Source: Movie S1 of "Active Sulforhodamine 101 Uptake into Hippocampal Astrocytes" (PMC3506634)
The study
The authors bathe acute mouse brain slices (hippocampus and ventrolateral medulla) in the red fluorescent dye sulforhodamine 101 (SR101), used elsewhere to mark astrocytes, and test which cells it labels and how it gets into them.

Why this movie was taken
It follows dye labelling in the hippocampal CA1 region of a slice from a transgenic mouse expressing EGFP (green) in astrocytes under the human GFAP promoter; red is SR101. One stack is recorded without dye, then 0.1, 1 and 10 µM SR101 are bath-applied in turn, 20 min each, with no washout in between. It is a single 3D view of two-photon z-stacks (70 µm deep, 2 µm steps), one stack every 2 min, 0 to 60 min; time and dye concentration are printed on the frames. Added markers show where intensity was measured: white spots, selected EGFP-labelled astrocytes; blue spot, background within the slice; purple spot, bath solution above the slice. Scale bar 40 µm.

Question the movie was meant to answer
How does SR101 fluorescence in astrocytes compare over time with that in the surrounding slice and in the bath, at each dye concentration?

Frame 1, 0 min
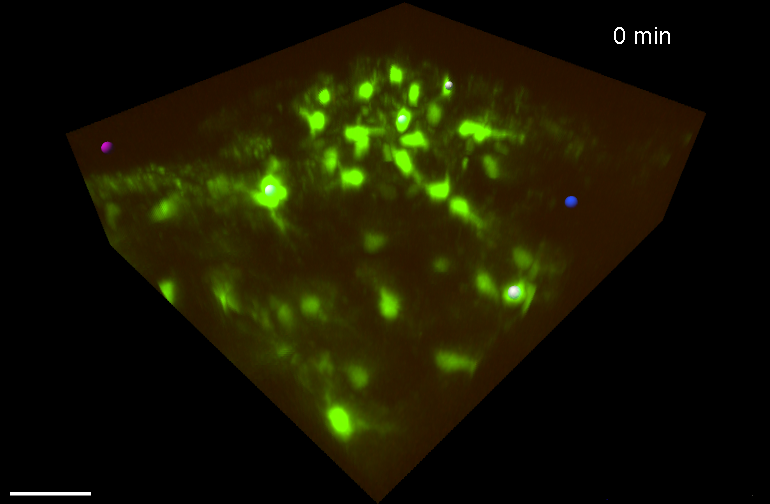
This is living CA1 tissue in which astrocytes, marked by EGFP from the human GFAP promoter, sit among unlabelled neurons, other glia and extracellular space. Astrocytes normally clear potassium and glutamate, contact vessels with endfeet, and share small solutes through gap junctions. SR101 is a small, water-soluble sulfonated dye that should cross lipid membranes poorly. From the bath it must first diffuse through the narrow, winding extracellular space; a cell can then concentrate it above its surroundings only if something carries it in or holds it there. Candidates are a membrane transporter, probably one for organic anions, or binding inside the cell; gap junctions could then spread it between astrocytes. Raising the dose tenfold at each step tests whether astrocytes outpace the slice background and bath, and whether that advantage survives at high dose.

At 0 min no dye is present, and the astrocytes show EGFP-filled somata, some with thick proximal processes, but no distinct SR101 signal. The faint, even haze in both slice and bath is the detection baseline. EGFP brightness varies between cells, probably through promoter activity and depth, so it does not predict uptake. Cells lacking EGFP cannot be assumed to be non-astrocytes.

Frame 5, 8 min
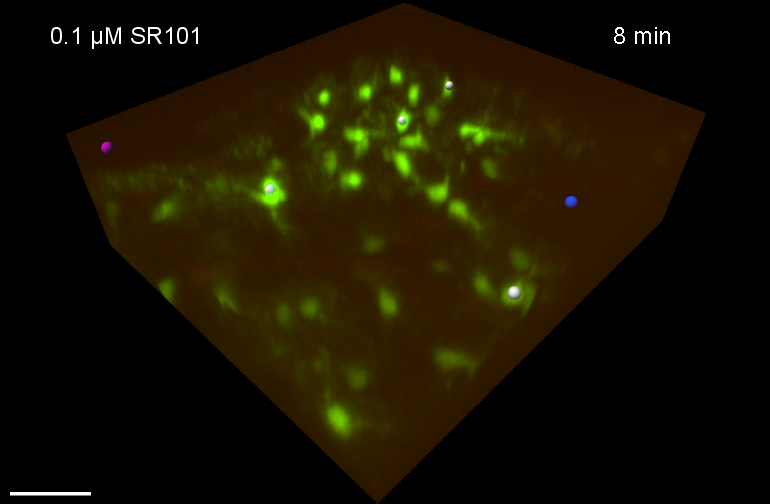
At 0.1 µM, SR101 is first being held at a few places in the slice, while the EGFP-labelled astrocytes are not yet clearly concentrating it. A faint long band crossing the tissue is barely traceable from about 4 min, and by 8 min it and a few soma-sized patches rise slightly above their surroundings. The weak haze between them is not good evidence of dye, because slice and bath brighten together in this stack and the gap between them hardly changes. Extracellular SR101 at this dose is therefore probably too dilute to see, and what appears is dye that some structures already retain, after exchange of the bath and diffusion through extracellular space. No EGFP-labelled soma yet stands out in SR101, so if a carrier is working, it has so far moved too little dye to show against the strong EGFP.

EGFP fades steadily in nearly all the astrocytes, while their somata and thick processes keep their shape and place. This is most likely photobleaching from repeated scanning; leakage from dying cells would probably be less uniform. The fading therefore gives no evidence of dye uptake or astrocyte damage.

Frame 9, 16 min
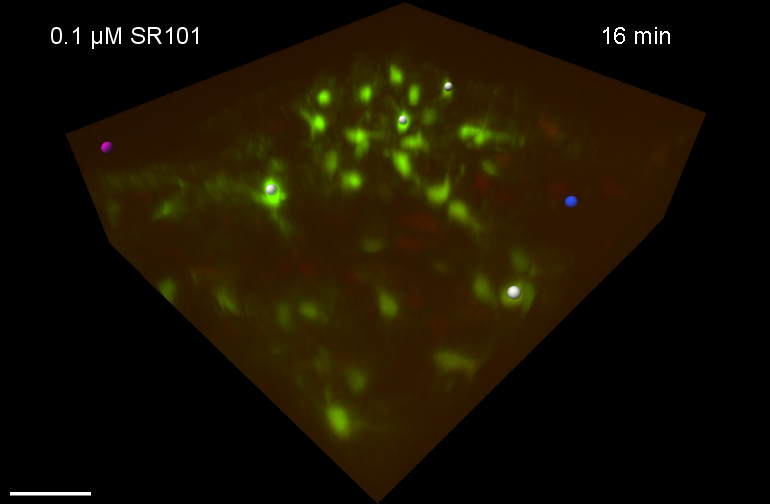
Some cells are now gathering SR101 faster than the surrounding tissue, even at 0.1 µM, and a few of them are EGFP-labelled astrocytes. The clearest are compact, soma-sized bodies without visible EGFP between the astrocytes, just detectable at 8 min and gradually clearer by 16 min at fixed positions. Part of the patchiness at 8 min was therefore these cells.

The bath stays at its baseline, so these cells outshine their own dye source. Passive equilibration alone would not readily explain that; carrier-driven uptake or intracellular binding would, although binding can also make a dye brighter. The slow rise fits gradual loading. The cells may be astrocytes with a weak or silent transgene, but other glia, neurons or leaky damaged cells that bind dye remain possible.

Several EGFP-labelled astrocytes, including a neighbouring pair near the centre and the deep lowest soma, show a smaller, steady SR101 gain from about 6 min onward. Other EGFP-labelled cells and processes that fade as much or more gain none, so bleaching alone does not produce it. The gain is easy to miss under strong EGFP, and most upper somata barely exceed their surroundings.

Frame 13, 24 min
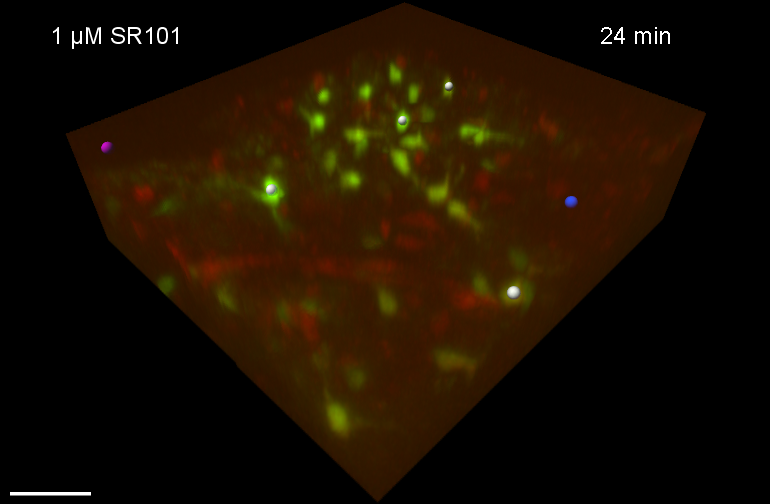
Raising the bath to 1 µM separates fast-filling sites from slow-filling cells. Cells that had loaded slowly through the end of the 0.1 µM step now gain dye several times faster, as expected for uptake or binding still limited by dye supply. Other places jump within 2–4 min: new soma-sized bodies, some clustered deep to a long band, and the band itself, only faintly traceable before, stand out clearly by 24 min. Such speed suggests dye entering an open space or permeable cells, whereas the cells that loaded first climb more gradually.

The band's length and tubular course suggest a blood vessel. Its lumen could fill through a cut end, but it outshines the nearly unchanged bath, so dye is probably also held in the vessel wall or in astrocyte endfeet wrapping it.

Most EGFP-labelled somata still show no strong SR101. The neighbouring pair near the centre and a few others continue their small gain, which exceeds what fading EGFP would give. Most of the newly labelled bodies lack visible EGFP, so their identity stays open.

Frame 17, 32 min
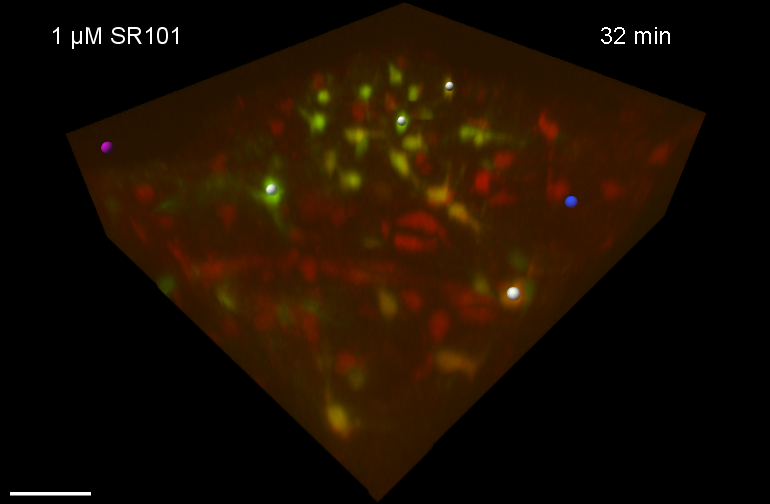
The EGFP-labelled astrocytes are now clearly among the cells accumulating SR101. The neighbouring pair near the centre, the deep lowest soma and the marked cell nearest the lower right gain most, but nearly every clearly separated EGFP-labelled soma gains some, and their average lead over the tissue beside them more than doubles from 24 min. The marked astrocyte toward the bath gains little and the upper somata still look EGFP-dominated, through slower uptake, poorer dye access or EGFP masking.

Many cells without visible EGFP brighten further, and one extends a thin SR101-filled process. The bath stays flat and the slice background rises only slightly, so the cells' advantage widens at constant dose. Continued filling without a plateau fits rate-limited carrier uptake, though slow binding remains possible.

The sites that filled fast by 24 min, including the diffuse band, have instead levelled off, as expected for spaces or permeable cells that equilibrate quickly with the supply. Separate bodies meanwhile brighten along the band, so the presumed vessel probably holds both a fast, diffuse pool and slowly loading cells beside it. Two SR101-rich bodies flank a narrow dark gap, possibly perivascular cells or endfeet around an unlabelled capillary.

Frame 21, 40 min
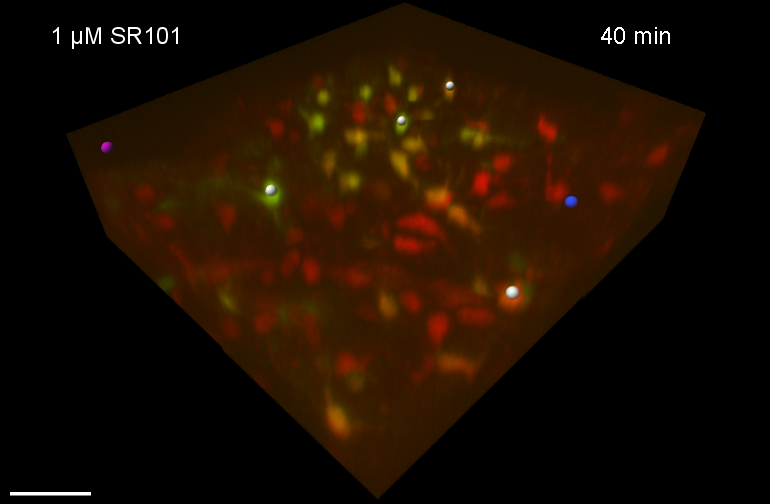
EGFP-labelled astrocytes keep accumulating SR101 to the end of the 1 µM step, so loading continues without a supply increase. Their average lead over neighbouring tissue grows by about a third between 32 and 40 min. The deep lowest soma gains most steadily, the marked cell nearest the lower right also rises, and of the central pair one cell rises while the other slows. EGFP fading adds to the apparent shift, but the SR101 signal itself strengthens. Bath and slice background dim slightly together in the last stack, which is not a biological change; relative to the bath, the slice creeps up. Widening leads at constant dose fit sustained carrier uptake or slow binding better than equilibration with the extracellular space.

The marked astrocyte toward the bath gains little, and the upper somata, although loading, still lag well behind. If gap junctions shared dye quickly, neighbours should become more alike; the persisting spread suggests slow sharing, unless EGFP is masking it.

The diffuse signal along the presumed vessel and the other fast-filled sites stay level or decline slightly, while separate bodies along the vessel persist and sharpen. The fast pool therefore seems to have equilibrated while slower cells continue to load.

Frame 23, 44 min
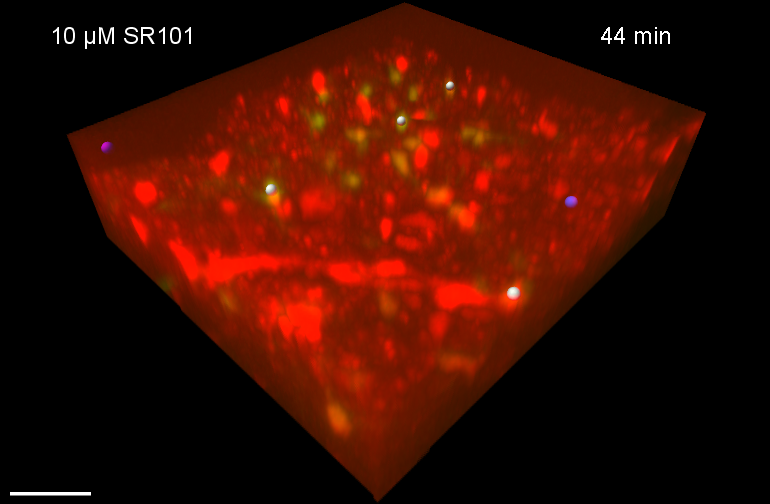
The tenfold dose step makes SR101 flood the slice faster than the EGFP-labelled astrocytes can extend their lead. At 10 µM the bath rises clearly above baseline for the first time, and much of the tissue climbs higher within 4 min, partly through dense small specks. These could be cell processes, debris or dye-binding matrix, so the slice signal is not purely extracellular dye.

The sites that filled fast at 1 µM jump again: the presumed vessel fills as a nearly continuous band within 2 min, and the cluster beside it flares. Following the supply this closely points to an accessible vessel space or wall, and to bodies with permeable membranes. In other work, superficial CA1 pyramidal neurons take up SR101 even without the astrocyte transporter OATP1C1 (PMC4286632), so some of these EGFP-negative bodies may be neurons.

The signal over most EGFP-labelled astrocytes roughly doubles, but the tissue beside them rises several-fold, so their average lead shrinks by about a third; the bodies flanking the gap also lose lead. Much of the gain may be haze overlying them, so 4 min cannot show whether a carrier is near its ceiling. The marked astrocyte toward the bath brightens abruptly on one side together with a separate small body next to it, which suggests overlap with fast-filling structures.

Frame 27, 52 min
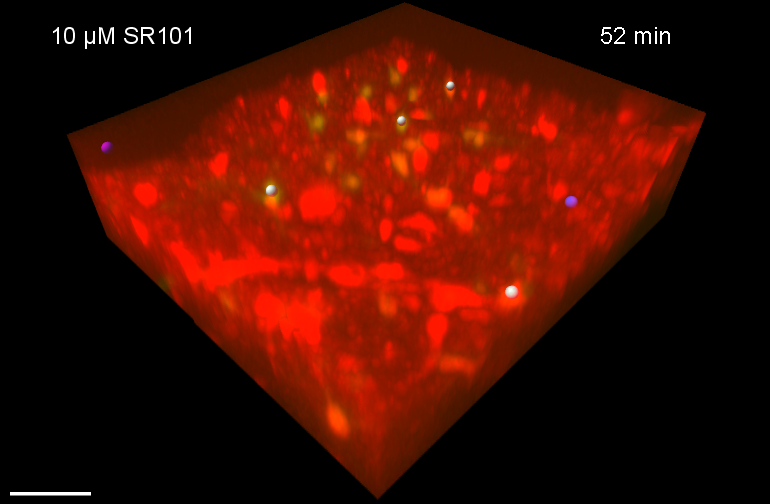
SR101 keeps accumulating in the slice at 10 µM while the bath has levelled off, so tissue retention is now setting the contrast. Specks and diffuse signal between the somata thicken steadily through 52 min. Because this background outshines the bath, it probably includes dye in fine processes or bound to tissue as well as extracellular dye.

The EGFP-labelled astrocytes also keep loading. Their average lead over neighbouring tissue, cut back at 44 min, recovers to its level at the end of the 1 µM step, helped by the upper somata that had lagged. Against the far brighter background this same lead is proportionally smaller, so the cells look less distinct. The bodies flanking the dark gap brighten as well. Loading therefore continues and a carrier ceiling is not established, although EGFP fading adds to the apparent shift.

A round body about 20 µm across, without visible EGFP, fills mostly in the first minutes at 10 µM and reaches the display limit by 48 min. Such speed suggests a permeable, injured cell, possibly a neuron, though uptake by an intact cell remains possible. A cell near the presumed vessel also reaches the limit, but it has loaded gradually since 0.1 µM, so it need not be damaged. The brightest cells can no longer be ranked.

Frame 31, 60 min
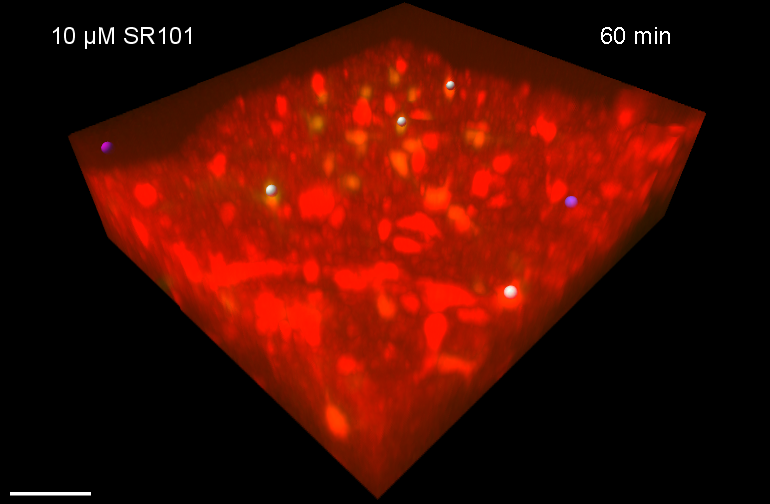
SR101 is still accumulating at 10 µM, more slowly but without reaching a plateau. The bath is level, yet the diffuse signal between somata keeps rising relative to it, at about half its earlier pace. The upper EGFP-labelled somata, which loaded least before, go on extending their lead over neighbouring tissue. Several strongly loaded astrocytes seem to have stopped, but they have reached the display limit along with many bodies lacking visible EGFP, so their apparent plateau is not evidence of a saturated carrier.

The central EGFP-labelled astrocyte's thin process carries SR101 ever more clearly, supporting dye inside an intact, branched cell. The marked astrocyte toward the bath shows no further local SR101 rise: the part that brightened abruptly by 44 min and the small body beside it both stay level or decline slightly, strengthening the overlap explanation.

Loaded astrocytes thus still outshine the slice and bath, but they stood out more cleanly at 1 µM. In other work, hippocampal astrocytes take up SR101 through the thyroid hormone transporter OATP1C1 (PMC4286632). The slow, continuing gain here fits such a carrier, overlaid by faster, less selective entry or binding at high dose, though without an inhibitor or washout the movie cannot identify the mechanism.

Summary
SR101 reaches CA1 cells from the bath through extracellular space, and some cells concentrate it well above their surroundings. At 0.1 µM (0–20 min), soma-sized bodies without visible EGFP load faintly from about 8 min, and several EGFP-labelled astrocytes gain a little. At 1 µM (20–40 min), two patterns separate. A presumed vessel and some EGFP-negative bodies fill within 4 min and then level off; nearly all clearly separated EGFP-labelled somata and many EGFP-negative cells climb steadily while the bath stays flat and the slice low. Carrier-driven uptake or intracellular binding would explain the slow climb; passive equilibration alone would not. At 10 µM (40–60 min), the bath rises and the fast sites and tissue specks flood within 4 min. The astrocytes' lead shrinks, then recovers, and loading continues to 60 min, slowing in the slice. I infer selective uptake overlaid by less selective entry or binding. EGFP fades throughout, probably from bleaching, exaggerating the shift toward SR101.

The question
Largely answered in order, not in ratios. At 0.1 µM, bath and slice stay at baseline and some astrocytes slightly exceed both by 16–20 min. At 1 µM, most exceed both, and their lead keeps growing (32 and 40 min). At 10 µM, the order becomes loaded astrocytes, then slice, then bath. The average lead drops by about a third at 44 min and recovers by 52 min, but over a much brighter slice, so astrocytes stand out less. Some remain weakly loaded. Overlying haze, fading EGFP, markers covering somata, display saturation from 44 min and the lack of plotted intensities prevent exact ratios. Without washout, dose and exposure time cannot be separated.

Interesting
1. EGFP-negative bodies fall into two groups. Slow loaders behave like the astrocytes, only stronger (16–40 min); they may be astrocytes with a silent transgene or oligodendrocytes, which other work shows can receive SR101 through gap junctions (PMC5328990). Fast sites track each dose step (24 and 44 min) and may be permeable cells or superficial neurons. The two patterns are clear; identity is uncertain. S100β, oligodendrocyte and NeuN staining and a spectrally separate viability dye would help.

2. EGFP-labelled astrocytes differ persistently: one of the central pair and the deep lowest soma load fast, while upper somata lag but still gain at 60 min. This could mean unequal carrier levels, dye access or weak coupling; some EGFP-labelled cells in this kind of mouse are NG2 cells (PMC4286632). I am moderately confident, given EGFP masking. Blocking OATP1C1 with thyroxine, and filling one astrocyte with SR101 with and without a gap-junction blocker, would test this.

3. The long band is faint by 8 min, fills by 24 min, levels off, and floods by 44 min, while separate bodies load slowly along it. Vessel space or wall plus perivascular cells or endfeet could explain this. The vascular identity is probable, not shown; lectin and AQP4 staining would test it.

